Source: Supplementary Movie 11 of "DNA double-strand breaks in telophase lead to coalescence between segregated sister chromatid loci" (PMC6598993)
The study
The authors arrest budding yeast (Saccharomyces cerevisiae) in telophase with the thermosensitive cdc15-2 allele (37 °C), make DNA double-strand breaks, and examine how the cells, their segregated chromosomes and their spindle respond.

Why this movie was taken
It is one of four movies (11-14) of microtubules in single live cells after 1 h in phleomycin, a radiomimetic drug that makes randomly distributed DNA breaks (10 µg/mL in the methods). Green is most likely GFP-Tub1, which labels microtubules; the channel is not labelled in the frames. The white line marks the cell outline; how it was made is not stated. There is one panel, showing a mother-daughter pair joined at the bud neck and part of another cell at the lower left. The methods describe wide-field imaging in a single focal plane, so signal may go in and out of focus. Stated timing is 2 s per frame for 2 min; the file has more frames than this implies, so the time per file frame is unsure. No clock or scale bar is seen in the frames supplied.

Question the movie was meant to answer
How are microtubules arranged in a telophase-arrested cell after phleomycin, and does the arrangement change over about two minutes?

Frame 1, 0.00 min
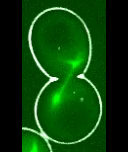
This mother-daughter pair is held in telophase because, at 37 °C, cdc15-2 disables a kinase of the mitotic exit network, so the cell cannot lower mitotic Cdk activity, disassemble its spindle and divide. Yeast mitosis is closed: spindle pole bodies embedded in the nuclear envelope nucleate nuclear microtubules on one face and astral microtubules on the other. In other work, overlapping interpolar microtubules, crosslinked by Ase1 and slid by kinesin-5 motors, push the poles apart, while astral microtubules and cortical dynein pull on them; a telophase spindle normally stretches almost from one end of the pair to the other. The experiment asks whether phleomycin breaks, made after sister chromatids have separated, alter this arrangement.

Here a thin tubulin bundle, probably the interpolar spindle, still threads the open neck and links the two compartments. Its bright ends, probably the pole regions, lie close to the neck and span only about a third of the pair's length, unusually short for telophase. Tubulin splays from one end in several arms, probably astral microtubules, and forms an elongated mass at the other. The spindle may have shortened after damage, but one focal plane cannot exclude tilt or unseen segments, and no earlier state is shown.

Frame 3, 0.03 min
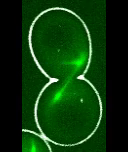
The short spindle moved and pivoted as a unit rather than lengthening or collapsing. The probable pole in the upper compartment shifted toward the nearby side cortex, while the one in the lower compartment moved slightly toward the neck. The bundle between them stayed straight and unbroken, and its apparent length barely changed. That fits a stiff, crosslinked interpolar bundle transmitting force from one end to the other, with little net sliding over this interval.

The force probably acts on astral microtubules. At the upper pole, one arm now lies close to the side cortex, where dynein could pull on it, and another reaches into the cytoplasm as a sharper line. The lower mass has narrowed into line with the spindle, trailing faint tubulin away from the neck, perhaps an astral bundle being dragged along. Microtubules pushing on the cortex could also move the poles, and a change of focus could sharpen the arms without growth. One step cannot show whether this movement is sustained.

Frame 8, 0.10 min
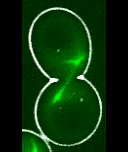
The upper pole did not keep moving steadily toward the side cortex. It first edged a little farther from the neck alongside that cortex, then eased back slightly toward the cell interior, while the lower pole stayed almost in place. The spindle therefore pivoted about its lower end by only a few degrees, with little change in length, which suggests shifting forces on astral microtubules rather than steady pulling to one side. The arm facing the cortex now leans outward toward it; a microtubule pushing there, or dynein losing its grip, could let the pole retreat, but the frames cannot separate these.

The arm reaching into the cytoplasm keeps its visible far end in about the same place, fading gradually into haze, so there is no clear growth or shrinkage of these microtubules; its slightly shorter look comes mostly from the pole moving toward that end. The bundle remains dim beside the upper pole but continuous through the neck, so focus is a likelier cause of the dimness than spindle breakage.

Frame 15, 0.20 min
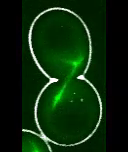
The short spindle is still intact and has almost stopped turning: its orientation stays nearly constant over this interval. The upper pole moves slightly, mainly toward the neck, while the lower pole barely moves. The bundle is at most marginally shorter, a change that tilt could explain, so there is no clear sign of elongation or collapse. Its faint upper half has brightened and is continuous through the neck even as overall fluorescence falls, supporting the view that the earlier dimness was a focus effect rather than breakage.

Beyond the lower pole, the tubulin extension has become thinner, longer and closer to the cell's long axis. Because the spindle itself hardly turned, this looks like an astral bundle pivoting about its pole. Such pivoting is known in budding yeast, where it is largely driven by the Kar9 pathway and helps microtubules find cortical anchors (PMC3983083); its cause is not visible here. At the upper pole, the cytoplasmic arm has dimmed near the pole, but haze faintly continues farther inward, and it now slants away from the neck; pivoting through the focal plane explains this at least as well as growth. The persistent cortex-facing arm could be pushing the pole toward the neck, though no contact is resolved.

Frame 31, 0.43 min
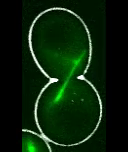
The spindle has stopped rocking noticeably: both probable poles stay nearly in place, and the bundle remains straight, continuous through the neck and about the same length. The upper pole's earlier drift toward the neck did not continue, so opposing forces on the spindle are probably close to balanced.

The astral arrays change more. At the upper pole, the cortex-facing arm lengthens over successive frames, comes almost into line with the spindle and ends close to the side cortex. Plus-end growth is a likely cause, though tilting into focus could contribute. Because the pole did not retreat as this arm extended, the idea that it pushes the pole gains no support. The cytoplasmic arm now extends faintly toward the opposite side as a thin, dim line without a clear end.

Beyond the lower pole, the tubulin extension swings toward the nearby side cortex, fades, briefly returns and fades again. Such reversals fit pivoting through the focal plane better than steady disassembly.

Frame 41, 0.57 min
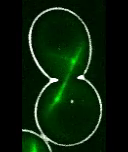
The spindle is rocking again, so the balance of forces inferred earlier was only a pause. The upper pole first shifts inward and toward the neck, holds briefly, then moves back away from the neck without returning to the side cortex. The lower pole hardly moves, leaving the spindle steeper. Its apparent length dips slightly as the pole nears the neck, then recovers to a little above its earlier value; tilt is the simplest explanation, though slight sliding of interpolar microtubules cannot be excluded.

The pole's first shift coincides with blurring of the cortex-facing arm. That arm then sharpens, reaches farther and turns more nearly parallel to the side cortex while the pole moves away from the neck. Simple end-on pushing would drive the pole toward the neck, so lateral dynein pulling is a better guess, although no cortical contact is resolved. The cytoplasmic arm persists faintly.

Beyond the lower pole, the extension returns, curves, then straightens toward the side cortex, supporting pivoting or regrowth over permanent loss. Compact foci now separate the bundle from arms at both ends, strengthening their identification as spindle poles.

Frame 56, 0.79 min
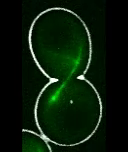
The spindle first lengthens a little in projection, then swings about the neck region by roughly ten degrees, with both poles moving toward opposite side cortices, so the lower pole is no longer the nearly fixed pivot it was in earlier intervals. The upper pole first moves farther from the neck, then the lower pole shifts away too, and the distance between them rises by almost a tenth by about 0.7 min. As rotation dominates, only part of that gain is lost, so the spindle ends slightly longer than it began. Modest interpolar sliding could do this, but a spindle tilting into the focal plane would look the same.

The bundle stays continuous but, for the first time clearly, bends gently near the upper pole, where it merges smoothly into a curved astral arm running almost parallel to the side cortex. Opposing lateral forces on the two astral arrays, perhaps from dynein, could turn and bend it. Resistance from the nuclear envelope in the narrow neck might contribute, but neither force is visible.

The lower astral extension faded to a short stub by the time the swing was well under way. It may have shrunk or left focus, so no resolved microtubule explains that pole's movement.

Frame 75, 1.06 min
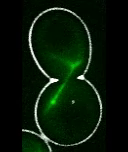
The spindle finishes its swing, reaches its greatest apparent length, then shifts along its axis toward the lower compartment and partly recoils. Its gentle bend soon relaxes, suggesting that the bundle is elastic and the bending load brief, while the lower pole goes a little farther toward its side cortex. That pole then creeps away from the neck as the upper pole wobbles in place, so the projected length peaks near 0.96 min, about a fifth greater than at 0.43 min. Then, in one quick step of about two seconds, the upper pole jumps inward toward the neck as the lower pole moves farther from it. The lower pole finally backs up, leaving the spindle steeper and shorter than at its peak. Real sliding of interpolar microtubules or tilt could explain this slow rise and fall.

Beyond the lower pole, the astral extension reappears and reaches toward the side cortex, so dynein pulling there could draw the spindle through the neck. At the upper pole, the arm running along the cortex fades and only faintly returns, while a short arm now points toward the cortex opposite a sharper cytoplasmic arm. Pushing by that short arm could also help, although no contact is resolved. The bundle dims in its upper half but remains continuous.

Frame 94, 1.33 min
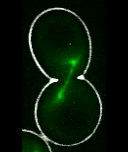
The spindle reverses its previous shift and is drawn back through the neck toward the upper compartment, so that excursion was an oscillation rather than lasting transport. At first the lower pole retreats toward the neck and cell interior, while the upper pole only wobbles. Late in the interval both poles step toward the upper compartment together, as expected if the bundle still couples them mechanically.

The spindle ends steeper and about 15% shorter in projection, the largest shortening so far. It develops over the first two-thirds of the interval, while one pole approaches the other rather than both moving together, and it does not recover. Inward sliding or loss of interpolar microtubule length could do this, but the lower pole and its astral extension blur as it happens, so tilt is at least as likely. The bundle remains continuous but bends gently again near the upper pole, fitting a flexible rod under brief load.

The two upper arms first form a sharp Y, then fade to short, diffuse stubs. Depolymerisation or defocus could explain this. Dynein pulling from the upper cortex, or weaker pulling below, may drive the return, but no resolved contact identifies the source.

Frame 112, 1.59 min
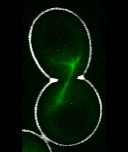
The spindle reverses again, moving along its axis back into the lower compartment and then stalling, so its travel through the neck now looks like repeated oscillation under shifting forces. Both poles move that way over the first half of the interval, the lower one farther, and then hold nearly still. The projected length recovers only about a quarter of what it had lost, so most of the earlier shortening persists through the reversal. Lasting tilt or a genuinely shorter interpolar bundle would both fit, and the lower pole is now dim and diffuse, which makes its end harder to place.

During the shift, the lower astral extension sharpens and reaches toward the side cortex, then fades as the poles stall. This timing fits transient dynein pulling from below, although no cortical contact is resolved. The upper arms lengthen mainly after the movement ends, one toward the side cortex and a fainter one across the cytoplasm, so their extension probably did not drive it. Their return from stubs could reflect regrowth or refocusing. The bundle stays continuous through the neck.

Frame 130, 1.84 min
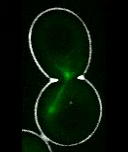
The whole spindle is being transported toward the lower compartment, in the largest displacement so far, so the stall in the last note was only a pause. The lower pole first swings toward the side cortex. Both poles then travel away from the upper compartment, hesitate with a slight recoil, and step again. The upper pole ends at the mouth of the neck, leaving most of the spindle in the lower compartment. Both poles move about equally far, roughly 6% of the pair's length, and the projected length ends almost unchanged, so this is translation of a coupled bundle rather than interpolar sliding.

The upper astral arms fold from a broad spread into a short V trailing away from the neck, as if dragged behind their pole. Dynein pulling from the lower cortex is a reasonable guess, but the lower extension is faint for most of the travel and shows as a short streak toward the side cortex only during the recoil, near 1.77 min, so its visibility does not track the pulling this would need. Pushing by upper arms remains possible. Centromeres usually stay tethered near the poles, so upper chromosomes could be drawn toward the neck, though DNA is not visible here.

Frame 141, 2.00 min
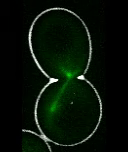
The lower-directed transport runs a little further, then stalls and recoils, so the spindle ends about where it began along its axis, with its upper pole still at the neck. Both poles first step together toward the lower compartment, ease back, then make a quicker final step that also shifts them slightly sideways. The projected length ends almost unchanged, again favouring movement of a coupled bundle over interpolar sliding.

The lower astral extension reappears during the advance, persists through the early recoil and blurs at the last step. This loosely fits dynein pulling from below and then losing grip, although no cortical contact is resolved. The upper arms gather into a compact tuft, then reopen as a V during the final step; refocusing could contribute.

Across the two minutes, the spindle stays short and unbroken but highly mobile, ending displaced toward the lower compartment. Without an undamaged control here, this movie alone cannot attribute that behaviour to DNA breaks.

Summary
Telophase-arrested cdc15-2 cells keep their mitotic spindle because they cannot complete mitotic exit. In this pair, a thin tubulin bundle, probably interpolar microtubules, joins two bright foci, probably spindle pole bodies, through the open neck. Astral arms extend from both poles, and in other work dynein pulls on such arms from the cortex.

The spindle began short, spanning just under a third of the pair (0.00 min). It rocked until about 0.57 min, mostly through movement of the upper pole, with a pause near 0.43 min. It then swung about the neck and bent gently (0.79 min). From about 1.06 min it also shuttled along its axis, toward the lower compartment, back (1.33 min), and down again (1.59 min). A larger shift by 1.84 min left the upper pole at the neck, where it remained at 2.00 min. The bundle stayed continuous. Its projected length rose by about a fifth to a peak near 0.96 min, fell by about a fifth by 1.23 min, and ended close to where it began. The axial shift after 1.59 min, with both poles moving equally far, is coupled movement; the earlier rise and fall could be tilt or some interpolar sliding. Dynein is a plausible driver, but no cortical contact was resolved.

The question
This movie answers the question partly. After 1 h in phleomycin, this cell has a short, continuous microtubule bundle through the neck, with astral arms at both ends (0.00 and 0.20 min). The basic arrangement persists for two minutes, but its orientation and position change: the spindle tilts and bends at 0.79 min, lies back toward the upper compartment at 1.33 min, and is displaced into the lower one at 2.00 min. Astral arms vary throughout, although focus and fading fluorescence limit claims of growth or loss. In the study's mock-treated telophase cell (Movie 4), the two DNA masses lie about two-thirds of the pair's length apart, centre to centre, whereas the probable poles here are never more than about a third apart. That supports a shortened spindle, but it compares different cells and markers. The study offers this cell as its class with a shorter but stable spindle; Movies 12 to 14 show other arrangements under the same drug. No pre-drug or untreated tubulin record is shown, so this movie alone cannot show that breaks shortened or mobilised the spindle.

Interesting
First, both poles shift together along the cell axis (1.59 to 2.00 min). If centromeres remain tethered near the poles, this could carry upper chromosomes toward the neck. In another phleomycin-treated cell of the study (Movie 13), a pole briefly crosses the neck and returns, so such excursions are not unique to this cell. I am confident of the displacement but unsure of its cargo. Three-dimensional imaging of Spc42, a centromere tag and histone would test this, with and without phleomycin.

Second, the upper pole usually carries two diverging arms (0.20, 1.13, 2.00 min), while the lower typically shows one extension. The poles may differ in astral nucleation or microtubule stability, perhaps reflecting pole age or compartment; before anaphase, the old, bud-directed pole is known to form longer astral microtubules (PMC6754230). Confidence is low to moderate because arms leave focus. Z-stacks with pole-age labelling and tests of dyn1Δ and kar9Δ would help.

Third, the bundle bends briefly beside the upper pole (0.79 min), then straightens. This could reflect a flexible spindle under transient astral load, though projection might mimic it. Confidence is moderate for the bend and low for its cause. Laser cutting of astral arms, or fast volumetric imaging in dynein mutants, could test it.

